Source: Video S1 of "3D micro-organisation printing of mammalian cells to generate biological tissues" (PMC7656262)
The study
The authors develop a bioprinting method in which a free-standing microfluidic printhead circulates suspended cells at its tip, in open liquid, and is used to place cells on a surface without a supporting gel. A delivery channel pushes cells out; channels on either side of it are under negative pressure.

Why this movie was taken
It demonstrates how the printhead is operated, using SH-SY5Y cells (human neuroblastoma line). The view is transmitted light, with no fluorescent marker visible in the supplied frames. It is a single view with a text bar at the bottom naming the current step. The dish has a marked grid with letters. In the first half the tip is 250 µm above the surface; in the second half it is lower (the supplement text is cut off; the paper gives about 10 µm as typical for printing). In the general method the dish is pre-coated with a cell attachment agent and the stage moves the surface relative to the printhead. No scale bar or clock is visible in the supplied frames; frame interval and playback speed are not stated.

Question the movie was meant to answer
How do cells released from the printhead behave at each of the two heights above the surface?

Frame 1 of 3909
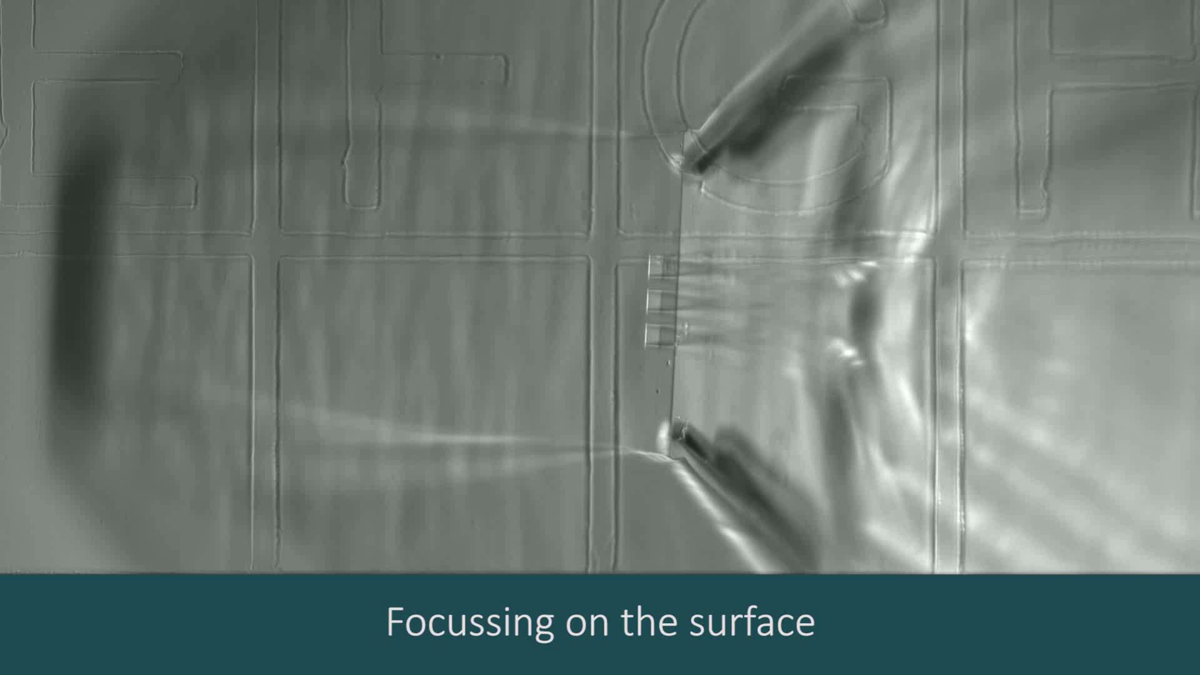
The system is a suspension of SH-SY5Y neuroblastoma cells, which normally grow attached but, once detached for printing, have to touch a surface again before they can adhere. The delivery channel pushes cells out of the tip into open liquid, and the flanking channels draw liquid back in. At this small scale flow is laminar, so a cell should follow the stream from outlet to suction unless gravity or contact with the dish takes it out of that loop. The three small openings at the tip are probably the delivery channel between its two suction channels.

The experiment probes how height changes a cell's fate. With the tip 250 µm up, many cell diameters, cells may be recaptured before they sink to the dish. At about 10 µm, roughly one cell diameter, they should meet the surface almost on release. If this dish is coated as in the general method, integrins and other surface contacts could then begin to hold them.

For now the system is empty. The caption says the operator is focusing on the surface, but the three openings are the sharper structure and the grid lines look slightly soft, so the dish itself has not been checked closely yet. I see no identifiable cells in the stream or settled on the grid, and a few specks by the tip are too small to call cells.

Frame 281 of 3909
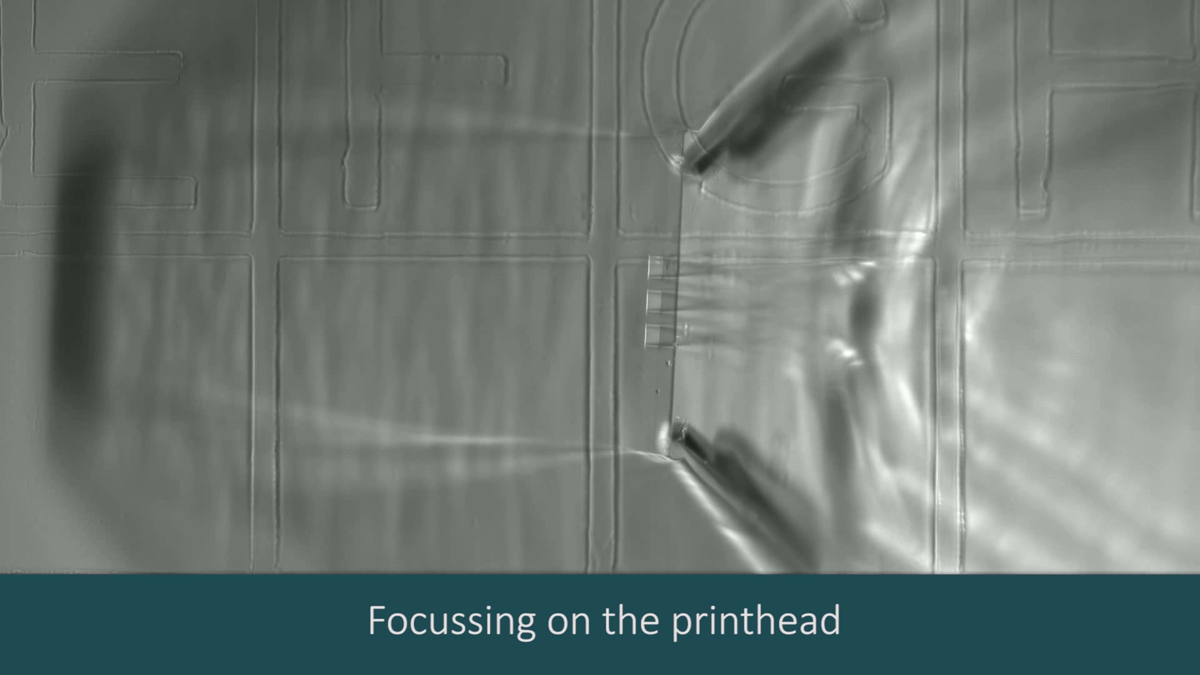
No cell has yet entered the open liquid or reached the dish, so adhesion has not begun. Focus first moves down to the surface, where the grid turns crisp and the tip openings blur, and then returns to the printhead, where the openings sharpen again. The outlet and the attachment surface therefore lie at different depths, but not far apart: with the openings in focus the grid is still easy to read. I see no rounded cells at either level, which gives a clean baseline for later deposition.

The gap between outlet and dish should matter once release starts. A detached cell of about 15 µm, slightly denser than medium, probably sinks at only several micrometres per second. From the planned 250 µm a fall would take most of a minute, probably longer than a trip from outlet to suction, so recapture should be favoured over contact with the dish. This remains a prediction until cells appear.

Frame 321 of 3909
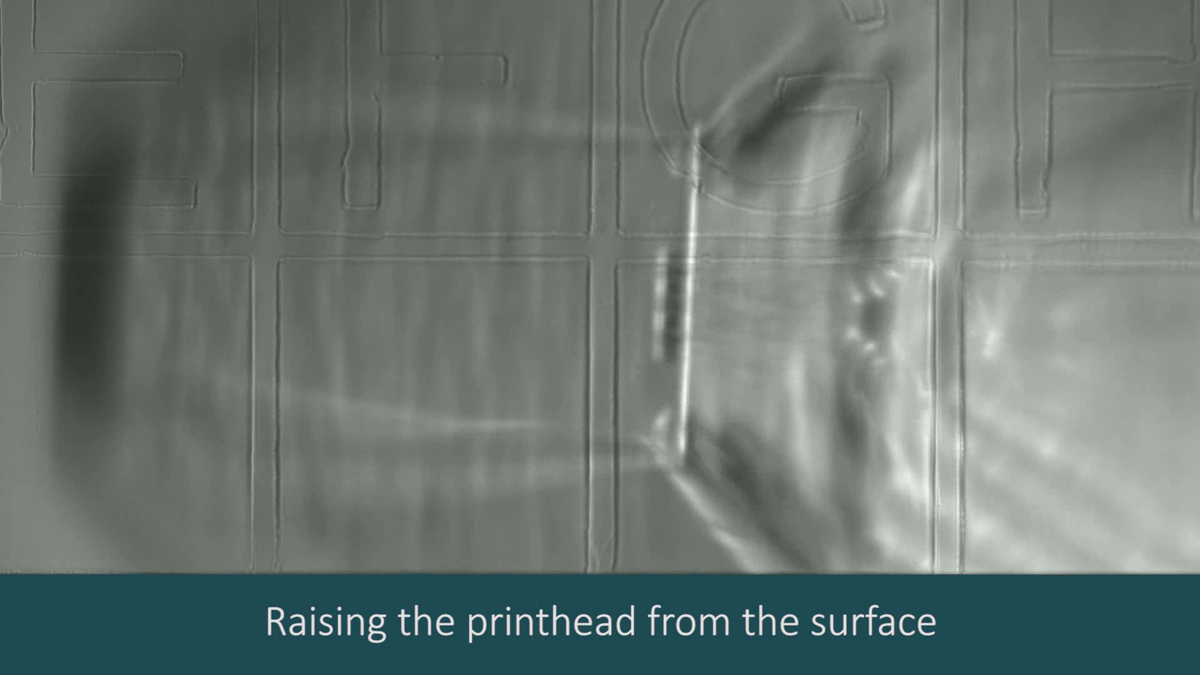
The system still holds no visible cells. What is changing is the distance a released SH-SY5Y cell would have to cross before it could touch the dish. The openings and tip edge blur in two steps, with a pause between, while the grid stays sharp. The tip is therefore moving away from the surface, rather than the focus shifting. Until now it was close enough for openings and grid to look nearly sharp together, so the rise begins only here.

Each step up should lengthen a cell's fall roughly in proportion, giving suction longer to recapture it. Moving away from the dish probably also frees the circulating stream from the wall, which would otherwise slow and deflect it and bring cells within reach of the coating, if one is present. The final height cannot be read from blur alone.

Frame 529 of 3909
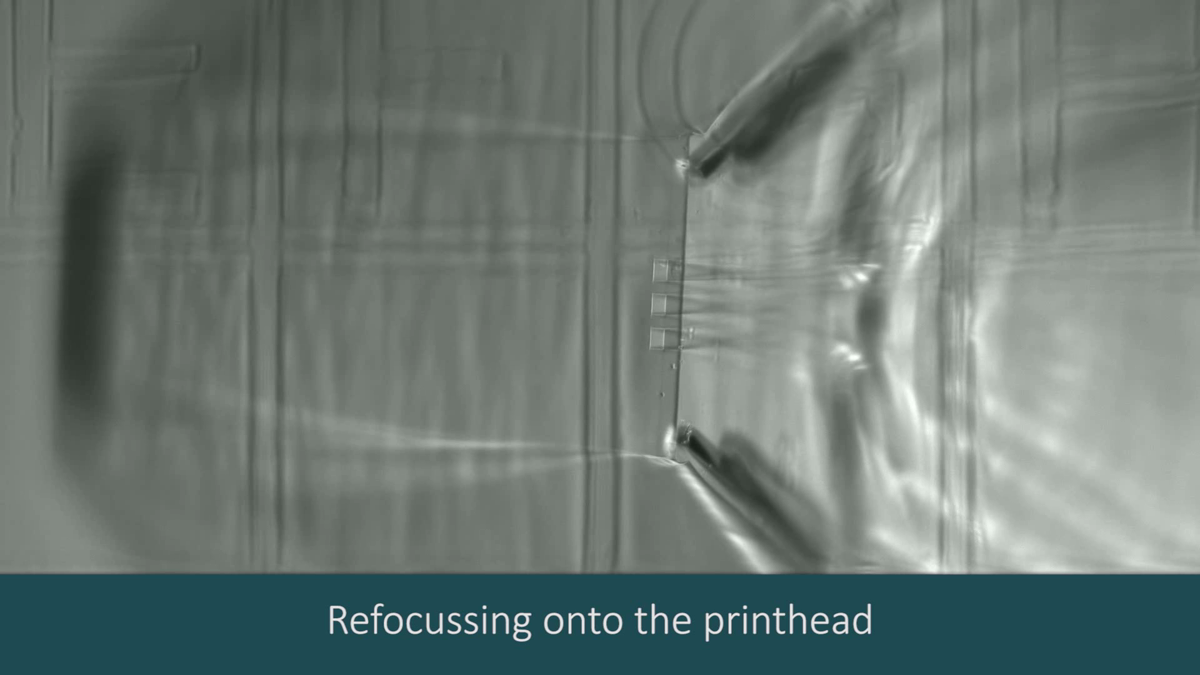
SH-SY5Y cells are still absent, but the place where they will be released is now clearly separated in depth from the place where they could attach. After the rise ends, focus climbs from the dish to the tip: the three openings turn crisp while the grid blurs, then both hold steady. Unlike the near-surface position, the two planes can no longer be sharp together. This supports a real gap, consistent with the stated 250 µm, though blur cannot measure it.

The openings look clear, and the few specks on the tip beside them do not move, so they are probably stuck debris rather than cells in the stream. Without cells as tracers, I cannot tell whether flow is running.

This focus also makes depth readable once cells appear. A cell carried straight from delivery to suction should stay fairly sharp, whereas one sinking toward the dish should blur as it leaves the outlet plane. A cell settled on the dish could therefore be hard to see here.

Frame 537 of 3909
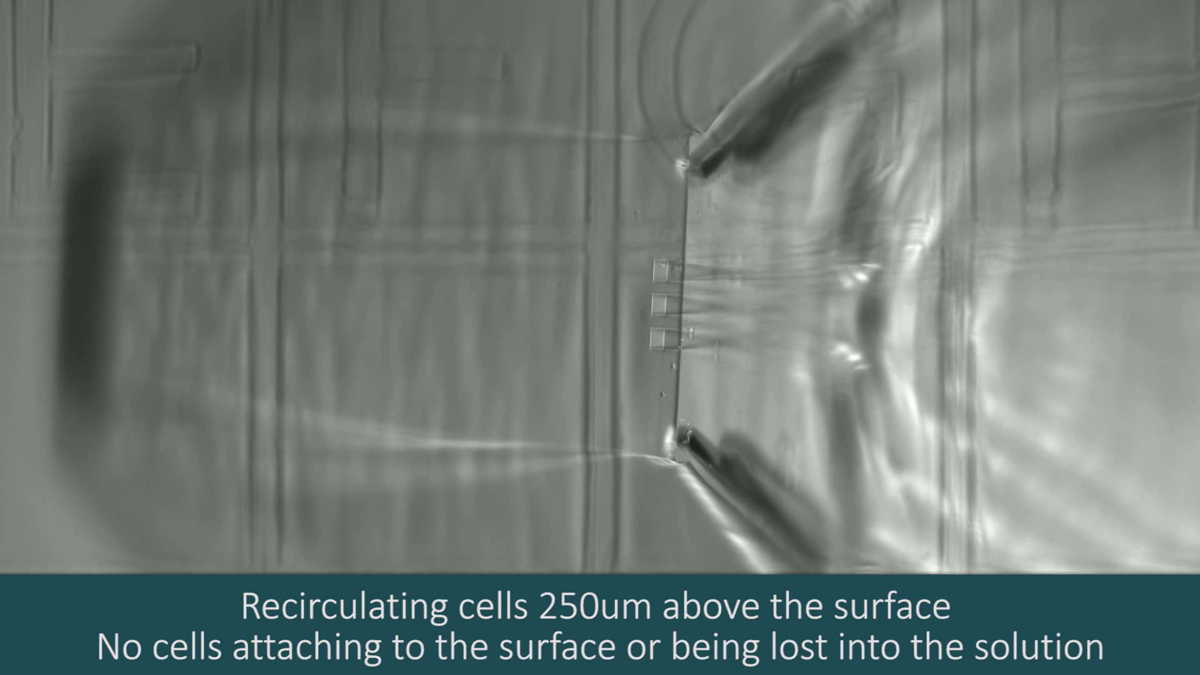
The SH-SY5Y cells have not visibly begun to circulate: the three openings and the liquid around them look unchanged, with no rounded cell or streak leaving the delivery channel or entering suction. Only the caption is new. It gives the height as 250 µm, which supports the earlier reading of a real gap, and says that no cells attach or escape.

That claim cannot be tested yet, because an empty stream would also lose no cells. The suspension may still be travelling through the delivery channel, or cells may be sparse or fast enough to cross the short outlet-to-suction path unseen in these few frames. Support for recapture would be cells leaving the delivery opening, turning sideways and disappearing into a neighbouring one while staying in focus. If suction takes in at least as much liquid as delivery releases, surrounding medium should also be drawn inward, helping to confine them.

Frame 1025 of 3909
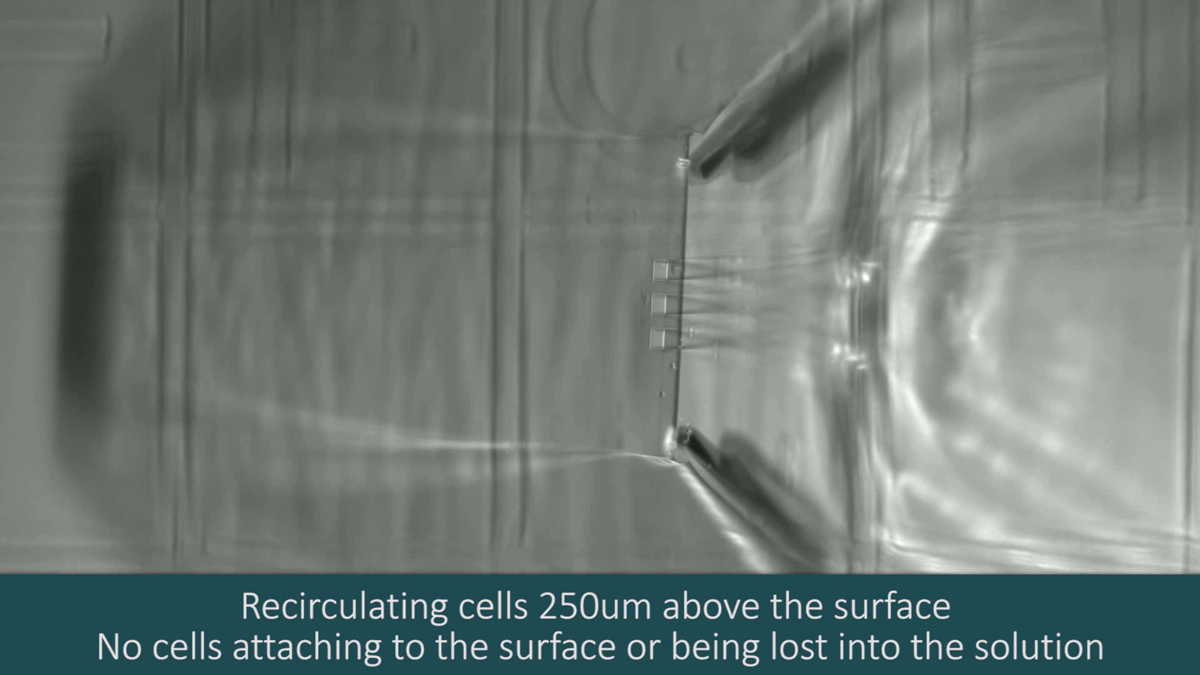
SH-SY5Y cells are now circulating in open liquid at the raised tip, and the stream keeps them there. Soon after the dish starts to move, loose groups of cell-sized bodies appear just outside the middle opening, and they keep coming in bursts throughout the interval. The clearest groups bend in a short arc toward the upper opening, and each has gone again shortly afterward. This is what the delivery-to-suction loop should produce, with the middle opening as outlet. The arc often favours one side, so the two suction channels are probably not pulling equally. The groups stay within about 60 µm of the openings, if a grid square is about 500 µm wide, and remain fairly sharp in the tip's focal plane. They are therefore retrieved before they sink noticeably.

Meanwhile the dish sweeps back and forth along one axis and steps sideways between sweeps, dragging medium past the outlet. That crossflow does not visibly peel cells away: no plume drifts off and no trail forms. In flat-tipped microfluidic probes, too, stronger suction can recapture injected molecules before they reach the surface (PMC4500946).

Cells move too fast between frames for one to be followed from opening to opening. A small mark beside the middle opening stays fixed while bursts pass it, so it is probably stuck material. The dish is out of focus, so isolated settled cells could still be missed.

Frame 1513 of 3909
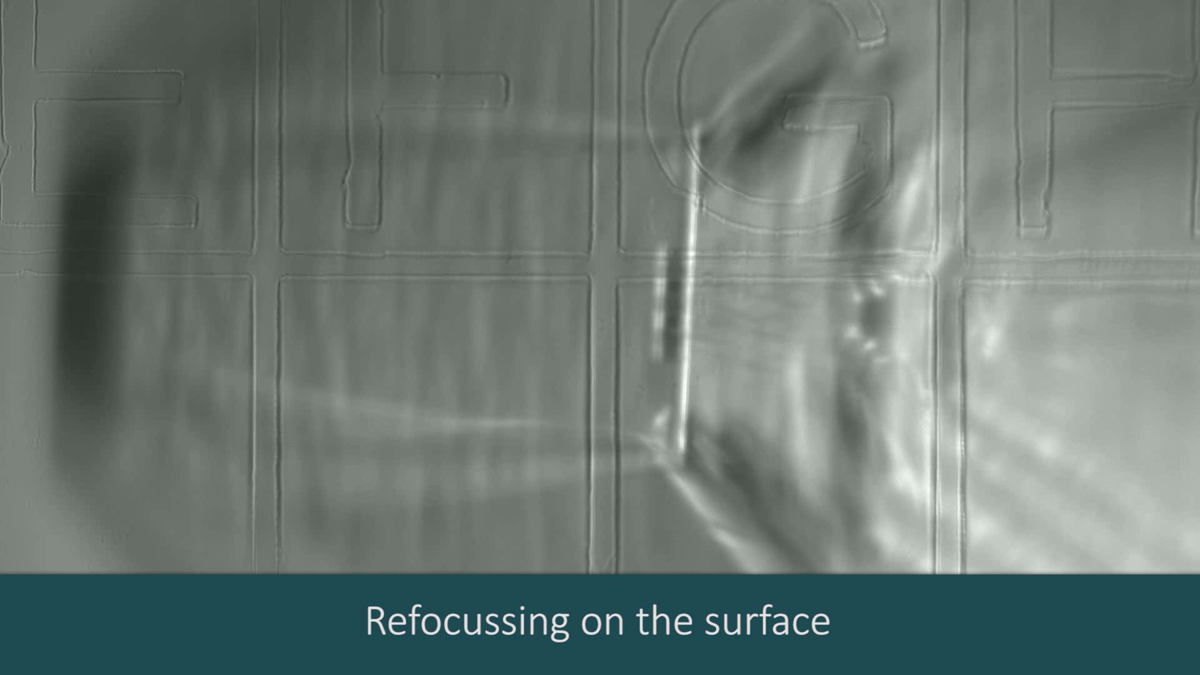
The SH-SY5Y cells that circulated at 250 µm have left no visible deposit on the dish. Bursts of cells keep appearing outside the middle opening until the last sweep ends. As the stage runs back toward its start position they stop, and the liquid at the openings stays clear, so delivery has probably paused or the supply has briefly run out. Focus then drops to the surface and the grid lines and letters turn crisp, yet no rounded cells lie among them.

This removes the main weakness of my last note, when the dish was too blurred to rule out settled cells. Because cells were in the stream during the sweeps, the bare surface fits recapture and not simply an empty stream: suction takes cells back before gravity brings them to a surface they could grip.

Two gaps remain. Part of the swept strip now lies under the tip, where it is seen through the printhead, and cells that landed outside this view or are still sinking would be missed.

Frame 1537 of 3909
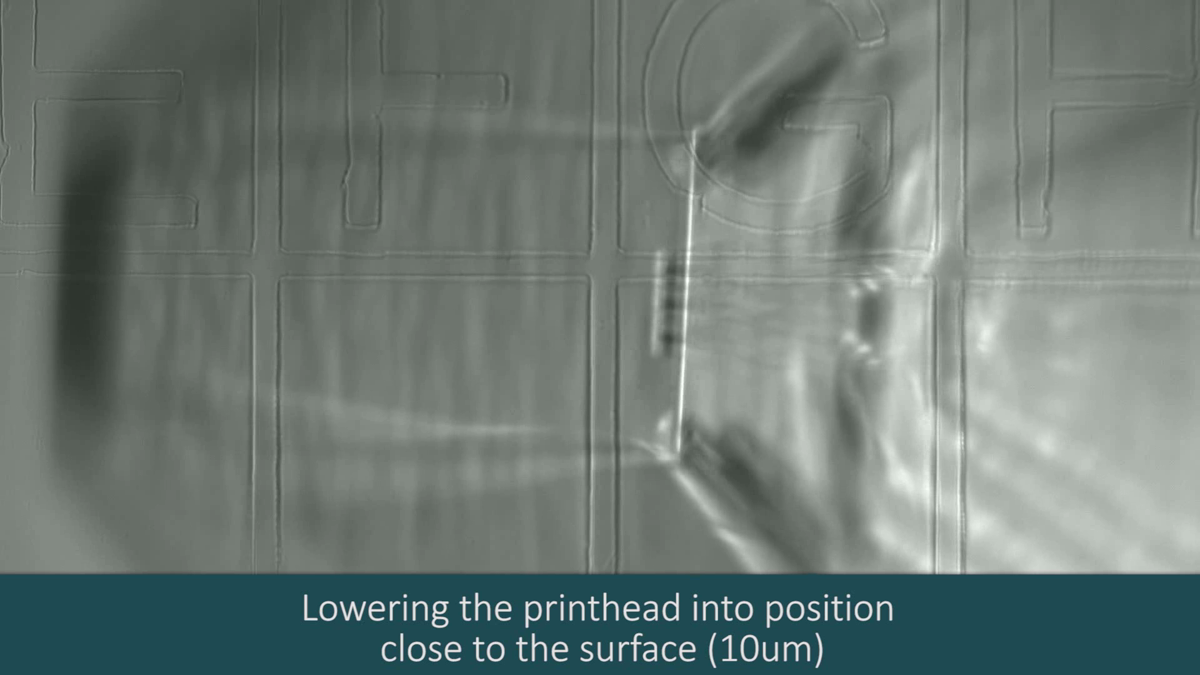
The route from release to possible attachment is getting shorter for the SH-SY5Y cells. The tip edge narrows to a crisp line and the openings begin to separate while the grid stays sharp, so the printhead itself is descending toward the dish. The openings are still a little soft, so the final height is probably not reached yet.

The caption's 10 µm target is about one rounded cell's diameter. At that height, sinking would take seconds rather than most of a minute, and the delivery-to-suction loop should be pressed against the dish. Flow slows to zero at a wall, so a cell carried there would probably roll or pause long enough for its first adhesive contacts, especially on a coated surface. Suction would still compete with that grip.

I see no cells on the dish or leaving the openings, so the surface beneath remains a bare baseline for the low-height test.

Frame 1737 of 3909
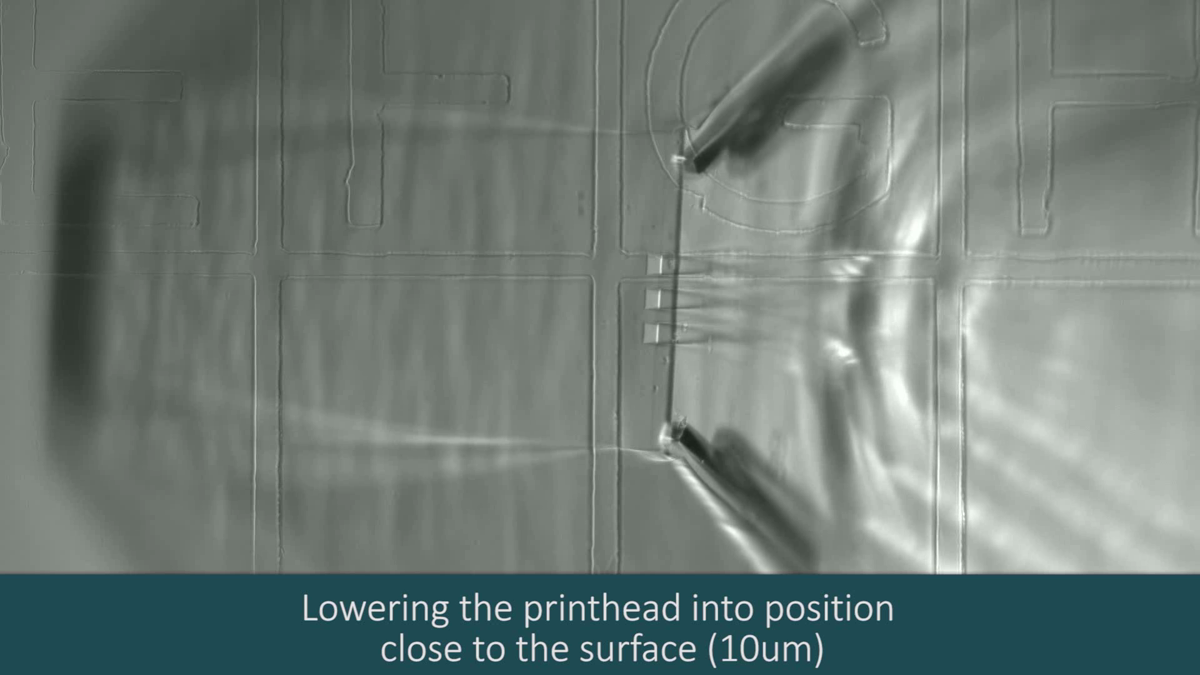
The SH-SY5Y cells now have almost no open liquid left to cross between release and a surface they could grip, yet none has appeared there. The three openings sharpen from a blurred band into separate outlets while the grid remains readable, then hold steady over the last part of the interval. The descent has therefore probably finished, with outlet and dish close to one focal plane. This fits the stated 10 µm, though focus cannot confirm it.

In such a gap, a rounded cell of about 10–15 µm could touch the dish as it leaves the outlet, with little need to sink. Confinement probably cuts both ways: it forces contact, but squeezing the same flow into a thinner layer raises shear on any cell trying to hold on.

The specks beside the openings sharpen with the tip and stay fixed to it, so they are probably debris. Without visible cells, I cannot tell whether delivery is running.

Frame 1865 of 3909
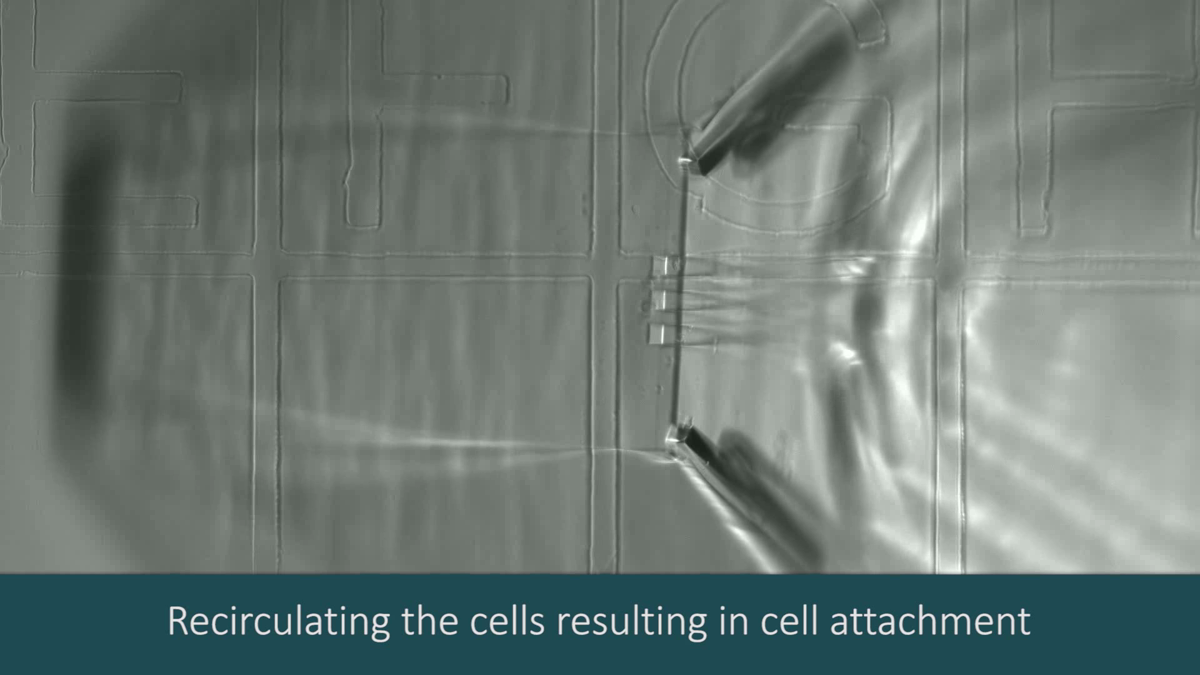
SH-SY5Y cells are probably just starting to reach the open liquid in the low position. For most of the interval the liquid outside the openings stays clear, while the tip is nudged sideways by about a cell's width and back over the still grid, a last positioning adjustment. In the final frames a faint patch appears just outside the middle opening, with at least one rounded outline of about cell size, and reaches up toward the upper opening. This is the same place and the same one-sided arc that cells took in the raised stream, so delivery has probably resumed.

The caption now says recirculation results in attachment, yet no cell is visibly left on the dish. Contact and attachment are separate steps: the narrow gap can bring a cell to the surface at once, but holding it requires adhesive bonds to form faster than the flow pulls it away. A cell that stays fixed to the grid as the stage moves would be the real test.

